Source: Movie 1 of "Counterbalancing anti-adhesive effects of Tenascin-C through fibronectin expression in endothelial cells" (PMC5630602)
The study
The authors culture vascular endothelial cells on different surfaces and ask how contact with TNC, a matrix protein found around tumour blood vessels, affects their adhesion, shape, movement and own FN matrix.

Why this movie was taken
It is the non-coated dish condition, the reference for two companion movies of cells on TNC or plasma FN. The cells are human umbilical vein endothelial cells (HUVECs), primary cells plated sparsely, with no coating protein added to the dish. Single panel, phase contrast, greyscale; no fluorescent marker is shown. The microscope used a 10x air objective. One image was taken every 5 min, starting from cell seeding. The supplement says 24 h, but the file has 210 frames, which at 5 min each is about 17.5 h, so the exact span is unsure. No clock or scale bar is printed in the frames.

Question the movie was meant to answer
How do sparsely plated HUVECs attach, change shape and move over the hours after seeding on an uncoated surface?

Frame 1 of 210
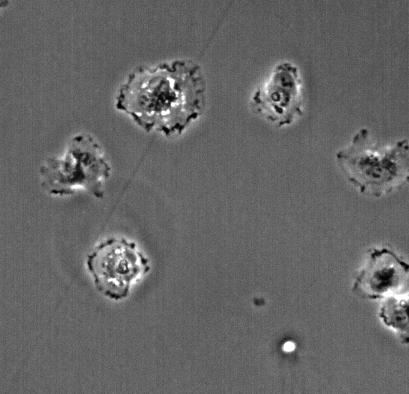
These human endothelial cells normally line veins as a flat sheet, gripping the matrix beneath them and their neighbours at junctions; plated sparsely, they must rely mostly on the dish. In endothelial cells generally, integrins bind matrix proteins and link them to actin. Actin polymerisation pushes out thin lamellipodia, new adhesions hold them down, and myosin contraction pulls the rear in. With no coating here, the first footholds are probably proteins adsorbed from the medium, if it contains serum, later joined by fibronectin the cells secrete and assemble. The experiment asks how well attachment, shape and movement proceed on that self-made footing, as the reference for TNC and plasma FN.

The cells have already attached and begun spreading, so the earliest rounded stage is largely over, and imaging probably started some time after they settled. Thin cytoplasm surrounds a thicker centre of nucleus and granules, probably vesicles. Dark, scalloped folds along the margins look like membrane ruffles, where protruding edge lifts because it is not firmly anchored. Two cells ruffle around most of their perimeter and so lack a clear front, whereas others are lobed or notched, suggesting uneven protrusion. Most are isolated; one pair touches. Direction and speed cannot be judged from one frame.

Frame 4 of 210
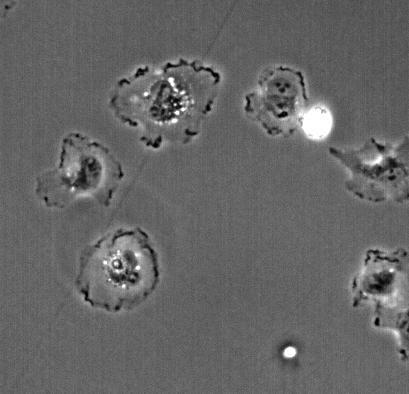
The attached cells are spreading almost in place: over about 15 minutes they convert compact bodies into thin sheets faster than they travel. The lower-left cell shows this best. Its outline widens by roughly a third, nearly evenly all round, while its phase-bright granules stay gathered near the nucleus and clear, flat cytoplasm opens around them. Actin-driven protrusion is probably outpacing retraction on most sides, with new adhesions holding each gain, so even this uncoated surface gives usable grip. The ruffled rim persists, but in the largest cell it has broken into separate arcs, suggesting protrusion is becoming local.

The right-hand cell is less steady: its lower side pulled inward and then pushed out again as a thin lobe, while another corner drew out to a point, a tug-of-war between contraction and adhesion.

A round, bright cell now lies beside the smaller upper cell. It was absent before, so it probably drifted in from the medium; whether it is viable or attached is unclear.

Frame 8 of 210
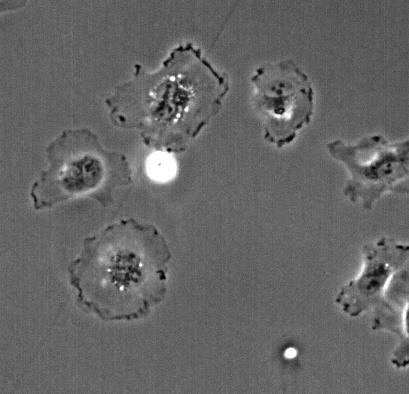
The cells are still flattening, but most are now beginning to sort their edges into protruding and quiet stretches. The lower-left cell remains the symmetric case: its area grows by nearly half in 20 minutes while its centre barely moves. In the largest cell, ruffling arcs first push out as separate lobes, then several fill in to form one broad edge facing away from the left-hand cell, probably as local Rac-driven actin assembly reinforces itself. The smaller upper cell loses ruffles and pulls in on one flank while advancing on the opposite and lower sides, an early, possibly temporary polarity.

The left-hand cell has lost most of its ruffles and is flat, with concave sides between corners. This suggests firmer adhesions there, with contractile tension between them.

The round cell blebbed briefly, then crossed to the largest cell within about 10 minutes. That is far too fast for crawling, so it was probably carried by the medium, with no lasting grip.

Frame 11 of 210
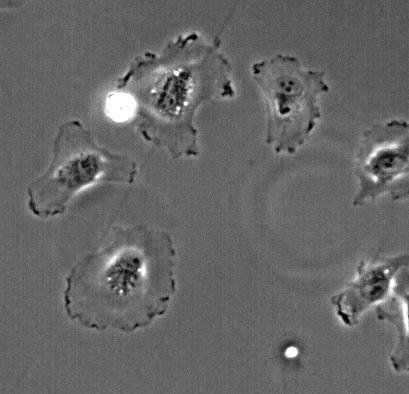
The cells are moving from general spreading to uneven pulling: their margins break into ruffled, protruding tips separated by smooth stretches that bow inward. The left-hand cell shows this best, becoming a three-armed shape in 15 minutes with ruffles back at its tips. Its concave sides probably reflect myosin tension between adhesions at the corners.

The largest cell's broad front did not last, so the self-reinforcement I suggested was temporary. Protrusion shifted to its upper-left edge and a lower lobe while the flank between its right and lower lobes drew in. The lower-left cell's expansion has slowed; it loses ruffles along its upper side and pulls in its upper-left flank, a first loss of symmetry. The smaller upper cell keeps its smooth left flank and advances opposite, so its polarity has lasted, though no cell has yet travelled far. The right-hand cell withdrew its pointed corner while pushing out along its top.

The round cell moved on again without spreading, supporting passive drift.

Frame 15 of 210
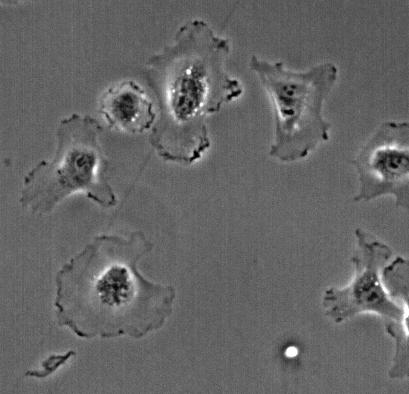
The round cell turns out to be viable and now takes hold. Between its settled neighbours it goes from a bright sphere, briefly oval, to a flat disc with a dark centre and a ruffled rim, most of it within about 10 minutes. Early integrin contacts probably triggered actin protrusion all round, flattening the cell before it had any front. This corrects my doubt about its grip: drift only brought it here, and the uncoated dish can support rapid spreading.

As it spreads, the largest cell withdraws its adjacent flank and lengthens, with ruffles at the opposite side and lower lobe. Contact-induced retraction is possible, but this cell was already shifting its fronts.

The older cells keep trading protrusions. The left-hand cell's right arm narrows to a point and disappears as a new ruffled lobe grows below it, probably after the old adhesions failed. The lower-left cell loses its symmetry, with a smooth notch cutting into its upper-right side. The smaller upper cell now bows inward between corners, suggesting rising tension.

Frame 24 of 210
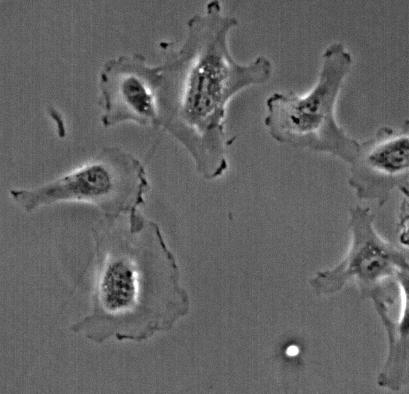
The cells are passing from spreading to polarised crawling shapes, and extending edges now bring them into contact. Over 45 minutes the left-hand cell resolves its three-way tug-of-war: its upper arm narrows, then retracts within about 10 minutes, while the lower-right arm fans into a ruffled front and the left arm remains as a tail. Loss of competing adhesions probably lets Rac-driven protrusion dominate one end and myosin tension the other. Its nucleus has advanced only modestly, so it is mostly stretching.

The lower-left cell fills its notch and withdraws its left flank; its upper edge meets the left-hand cell's front. The newcomer meets the largest cell within about 15 minutes and stays in contact, ruffling mainly on its free side. This fits contact-suppressed protrusion, perhaps with early VE-cadherin junctions, though simple overlap is possible.

The smaller upper cell's polarity did not last: it collapses to a spindle, then sends a ruffled lobe from its formerly quiet left side and a process to the right-hand cell.

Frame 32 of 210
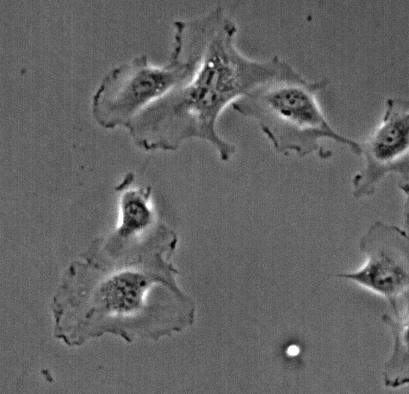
Rear release now completes the polarised cycle, but letting go does not guarantee progress. The left-hand cell's tail thins to a spike, then snaps in within about 10 minutes, probably as myosin tension breaks its last adhesions. Its nucleus moves toward the lower-left cell, yet its broad front also shrinks, leaving a compact, thicker body with small ruffles on its far side. The front I described was therefore short-lived.

The smaller upper cell similarly loses its upper arm and opens a ruffled lamella below, keeping a thin tail on the right-hand cell. The largest cell's right arm reaches it, and their contact persists, making a chain.

The newcomer briefly contracts, then re-spreads alongside the largest cell with its ruffles facing away, again fitting contact-suppressed protrusion. A broad lamella beside it, apparently the largest cell's, may partly overlap it, so mature junctions are not established. The lower-left cell re-extends its withdrawn left flank while its nucleus barely moves: remodelling still exceeds travel.

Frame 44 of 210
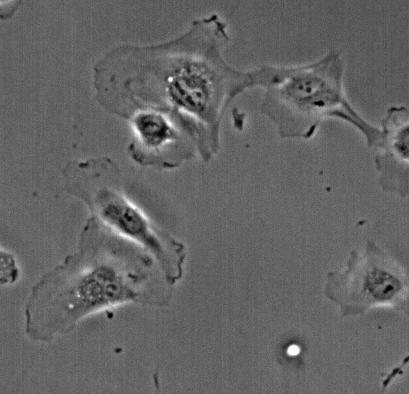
Contacts between these cells are still provisional, making them redirect rather than settle into a sheet. After its tail release, the left-hand cell presses against the lower-left cell for about 20 minutes, then reverses: a thin upper spike fans into a lamella and its nucleus moves back that way. This resembles contact inhibition of locomotion, in which protrusion is suppressed at the contact and rebuilt elsewhere, although the two remain touching.

The newcomer compacts and slides around the largest cell, still ruffling on its free side, while the larger cell's lamella fills the vacated area. The largest cell also narrows its lower lobe into a ruffled arm, then begins withdrawing it.

The chain I called persistent breaks and re-forms, first at the right-hand cell, then at the largest cell, so stable VE-cadherin junctions are unlikely there. The lower-left cell finally travels modestly: its right arm thins and retracts as its left front advances and its nucleus follows.

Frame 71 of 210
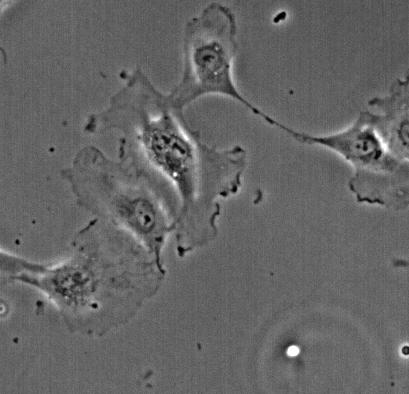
Productive crawling has now begun, though direction changes still cost much of the distance gained. The newcomer travels farthest: over about two hours it works round the largest cell's flank from below to above, then extends a broad front into free space. Its neighbour's edge probably guides it while contact suppresses protrusion on the shared side.

The left-hand cell follows the opposite course. It draws out a long tail across the lower-left cell, reels it in, reverses, then flattens between its two neighbours, which suggests its polarity is reset repeatedly. The largest cell's nucleus shifts toward it, and a broad ruffled edge forms on the side the newcomer left.

The smaller upper cell exchanges its contact with the largest cell for one with the newcomer. As they separate, this thins to a beaded thread, so adhesion there resists traction without holding the bodies together. The lower-right cell, free of visible neighbours, polarises and leaves the field. The others form a connected string, but not yet a sheet.

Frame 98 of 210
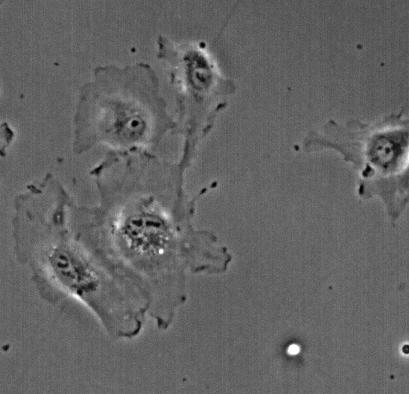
The cells crawl well individually but do not keep their neighbours, so the connected string rearranges over 135 minutes instead of closing into a sheet. The beaded thread breaks within 20 minutes, freeing the newcomer from the smaller upper cell, which moves away with the cell at its side; the thread's adhesion probably yielded to opposing traction.

The left-hand cell escapes its crowded position, passes above the largest cell within about 70 minutes, turns back, then fans into a broad front facing away from it. The newcomer also reverses repeatedly, ending with a thin tail still reaching the largest cell.

The largest cell now truly relocates: it gives up its upper arms, advances a wide lower lamella, and its nucleus follows, fastest around the middle of the interval. It then re-spreads on several sides and nearly stops. The lower-left cell replaces a narrow upper arm with a broad lamella. The uncoated surface therefore supports both grip and release, but lasting direction remains scarce.

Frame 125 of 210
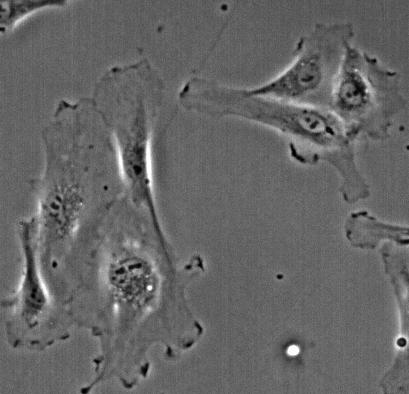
Partner exchange still dominates: cells reach new neighbours quickly but do not merge their groups into a sheet. The newcomer first doubles back beside the left-hand cell, then slides up past it and sends a ruffled arm to a touching pair at the right. The pair's lower member is almost certainly the smaller upper cell, back in view with the same dark body beside its nucleus, so former partners meet again. Within about 25 minutes the newcomer is stretched between both groups; by the next 20 its tail has let go and its nucleus lies beside the pair. The arm probably gained firm adhesions first, letting myosin pull the body across. The smaller upper cell responds by extending a long lamella along the newcomer, pointing back the way it came.

Left behind, the left-hand cell, which had backed onto the largest cell, reverses: a front spreads away while its body narrows, trailing a thin tail along that cell. The largest cell mostly swaps lower arms as its nucleus creeps downward. A spindle-shaped cell joins the lower-left cell.

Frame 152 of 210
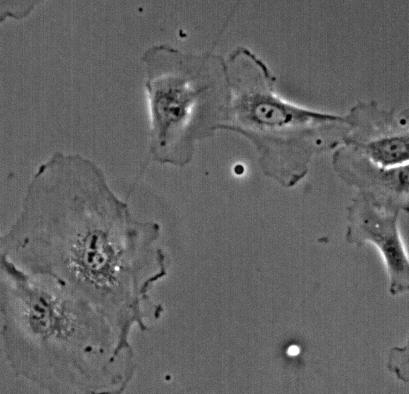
Partnerships are starting to last longer, but contact still does not build a sheet. The newcomer and the smaller upper cell trade places: the newcomer stays with the pair's other member, while the smaller upper cell follows its long lamella out of the group. Its front meets the left-hand cell's within about 30 minutes and its nucleus moves after it, leaving it stretched between that cell and the group behind. Its process to the group thins to a strand and then re-broadens. Early VE-cadherin adhesion might help hold these contacts, but overlap remains possible.

The left-hand cell drags a long tail off the largest cell, briefly spreads back toward it, then detaches within the last 25 minutes. It ends with a broad lamella against the smaller upper cell, so it has again exchanged partners.

Below, the lower-left cell slides down past the largest cell, mostly after the first 45 minutes. The largest cell shifts upward and flattens a wide lamella into the vacated space, consistent with protrusion favouring free surface. The spindle-shaped cell leaves the view.

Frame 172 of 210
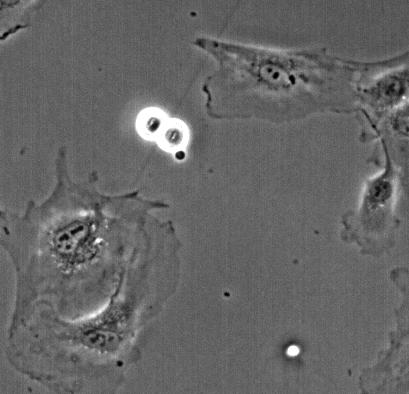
The left-hand cell leaves the crawling cycle to divide, the first mitosis seen here. It backs off the smaller upper cell and narrows to a spindle, rounds into a bright body within 20 minutes, and is two touching spheres 15 minutes later. Entry into mitosis generally disassembles focal adhesions (PMC9106588) while RhoA-driven actomyosin rounds and stiffens the cortex (PMC3763371), helping the spindle assemble. A contractile ring then probably pinched this cell in two, though abscission cannot be judged. The daughters stay at the rounding site and have not yet re-spread, so some attachment probably remains. Cells on the uncoated dish can therefore enter mitosis and begin cytokinesis.

The smaller upper cell keeps its contact with the pair at the right, probably now the newcomer and the former upper member, and spreads a broad lamella from its formerly taut lower edge as space opens. A cell below the pair comes up against it, then reverses, with a ruffled front leading away and a thin tail still attached, again resembling contact inhibition of locomotion.

The lower-left cell wraps its lamella around the largest cell's right side while the largest cell's upper margin retracts into spikes. Their extensive overlap argues against an ordered junction.

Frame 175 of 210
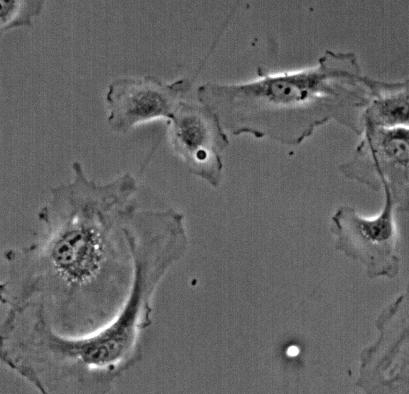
The daughters leave mitosis and regain their grip within 15 minutes. In the first 5 they lose their rounded shape and become angular; by 10, both have flattened into thin lamellae. As Cdk1 activity falls at mitotic exit, cortical tension generally relaxes and integrin adhesions reassemble. Residual attachments and matrix left by the mother may make this re-spreading especially quick. The daughters stay joined at a narrow, dark-tipped junction, perhaps with a midbody, so abscission remains uncertain. One ruffles mainly away from its sister; the other spreads toward the smaller upper cell, nearly meeting its edge.

The smaller upper cell withdraws its pointed upper corner early, leaving a smooth, probably tense upper flank while its lower edge ruffles. The cell below the pair keeps crawling away, its nucleus advancing as its tail stretches without letting go. The largest cell refills its spiky upper margin with ruffling lamella, while the lower-left cell thickens into a taut crescent around it, still without an orderly junction.

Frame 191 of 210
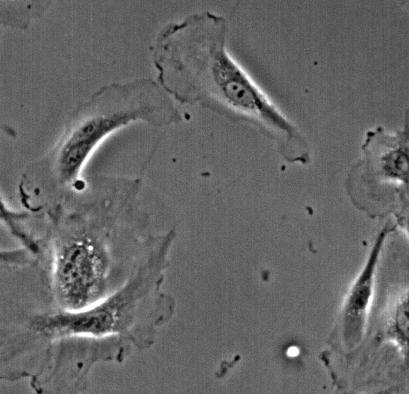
The daughters part only briefly before coming back together, so division adds nuclei without dispersing cells. Within 25 minutes one daughter crawls off, drawing their junction into a long, thin bridge. It then reverses. The bridge thins to a faint thread with a dark node, perhaps the midbody, and is lost from view at about 45 minutes as the sisters touch. By about an hour they lie side by side, and they end as one crescent-shaped outline containing two nuclei. Close overlap is the simpler reading, but a bridge that was never cut may have let them fuse into one binucleate cell; phase contrast cannot decide.

The smaller upper cell touches one daughter, and the contact draws into a thread that breaks by 30 minutes. It stays tethered to the pair until its tail lets go around 60 to 65 minutes in. Its nucleus, which had drifted toward the pair, then moves the other way behind a broad ruffled front. Rear adhesion, rather than weak protrusion, was probably limiting its progress.

The cell below the pair becomes a taut spindle, advancing toward a neighbour while its tail still reaches the pair. The lower-left cell straightens as its thick inner edge closes on the largest cell's nucleus, and a broad lamella of uncertain ownership spreads beyond it, suggesting crowding rather than an ordered junction.

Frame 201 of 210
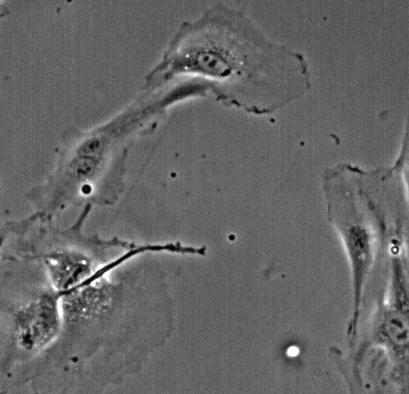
The largest cell and the lower-left cell stop blocking each other because one apparently passes beneath the other. The lower-left cell's nucleus moves away as its opposite side narrows into a long, dark process. By the end, the largest cell's granules have spread across the line of that process, which runs unbroken over them, into a broad lower lamella, while its upper margin withdraws, leaving spikes. Such underlap suggests weak contact blocking and no ordered junction here.

The daughters' shared outline reaches the smaller upper cell within about 10 minutes and stretches into a long band, yet the two nuclei stay together with no visible boundary. This strengthens the case for a binucleate cell, without proving fusion.

The smaller upper cell snaps in its tail by 25 minutes and builds a new front facing away from that contact, fitting contact inhibition of locomotion. The cell below the pair also reverses: its former front becomes a thin tail as ruffles and nucleus advance back toward the pair.

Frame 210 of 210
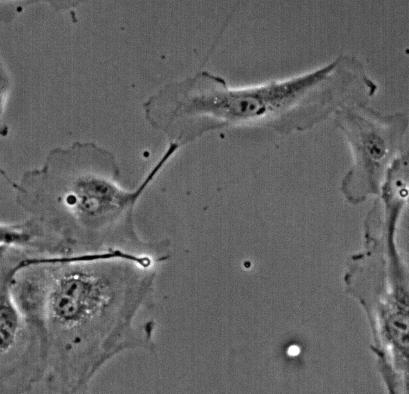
The crossing cells disengage, and migration rebuilds contacts elsewhere. The largest cell's nucleus follows its lower lamella, apparently beneath the neighbour's process, within about 10 minutes, while its upper margin withdraws more slowly. The lower-left cell's nucleus recedes, but its process stays stretched across the largest cell, swelling at the tip by 40 minutes as if losing its grip.

The two daughter nuclei stay side by side while their shared body withdraws its lower-left extension, builds one broad front and draws its link to the smaller upper cell into a single thin tail. This coordinated polarity makes a binucleate cell likelier, so the division may have added a nucleus without adding an independent cell.

The smaller upper cell pulls in its upper-left corner, elongates away from that link and meets the cell below the pair by about 30 minutes. That cell had climbed toward it, gradually shedding its tail.

To the end, the uncoated dish supports spreading, traction and release, yet contacts form a chain with gaps rather than a sheet.

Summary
HUVECs on the uncoated dish probably grip adsorbed serum proteins and their own fibronectin. Actin-driven protrusion extends their edges, adhesions hold the gains, and myosin-driven contraction releases the rear. Times count from the first frame (5 min each), which probably came some time after seeding.

During the first 50 min, the attached cells flattened almost in place, then developed ruffled tips separated by taut, concave sides. A drifting cell attached and spread by 70 min. By about 2 h, cells were polarising and touching. Tails snapped in by about 2.5 h, but fronts were short-lived. Productive crawling followed from about 3.5 to 6 h, with frequent reversals.

From 6 to 12.5 h, cells exchanged partners. The late arrival was pulled across along an arm that reached a pair, probably including its former partner, the smaller upper cell, which then crawled out to meet another neighbour. One cell rounded and divided by about 14.25 h. Its daughters re-spread within 15 min, briefly moved apart, then shared one outline. By 17.4 h, cells formed chains with gaps, not a sheet.

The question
After plating, the cells attach and spread without added coating, progressing from ruffled discs (frames 1–8) through multi-armed shapes (11–15) to polarised crawlers (24–71). They travel by extending broad lamellae and releasing tails, but reverse often, especially after contact (44, 98–125). Mitotic rounding and re-spreading (168–175) show that adhesion is reversible. Contacts remain provisional to frame 210.

The movie answers the question partly. Shape change and movement are clear, but initial attachment was largely missed, apart from the late arrival (frames 4–15). Few cells are visible, speeds were not measured, and matrix and junctions are unlabelled. It cannot show how TNC or plasma FN changes this behaviour.

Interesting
1. The daughters may have become one binucleate cell. Their bridge lengthened, thinned and was lost from view as they touched again (frames 180–184), and by frame 210 their two nuclei shared one front and one tail. Failed abscission is possible; close overlap of separate cells is the alternative. Confidence is moderate. Membrane and midbody labels, or dye transfer between sisters, would test it.

2. The largest cell apparently passed beneath the lower-left cell's process (frames 191–210), so contact does not always block protrusion. Weak or absent VE-cadherin adhesion might permit this. Confidence is moderate for underlap and low for the mechanism. Confocal z-stacks with VE-cadherin labelling, or VE-cadherin blocking, would test it.

3. The late-arriving cell flattened mostly within about 10 min, between settled neighbours (frames 11–15). Matrix laid down by those neighbours might have speeded its grip, or the cell may simply have been ready to spread. Confidence is low, since this is one cell. Seeding fresh cells onto decellularised, HUVEC-conditioned dishes, with and without fibronectin knockdown in the conditioning cells, would separate these.

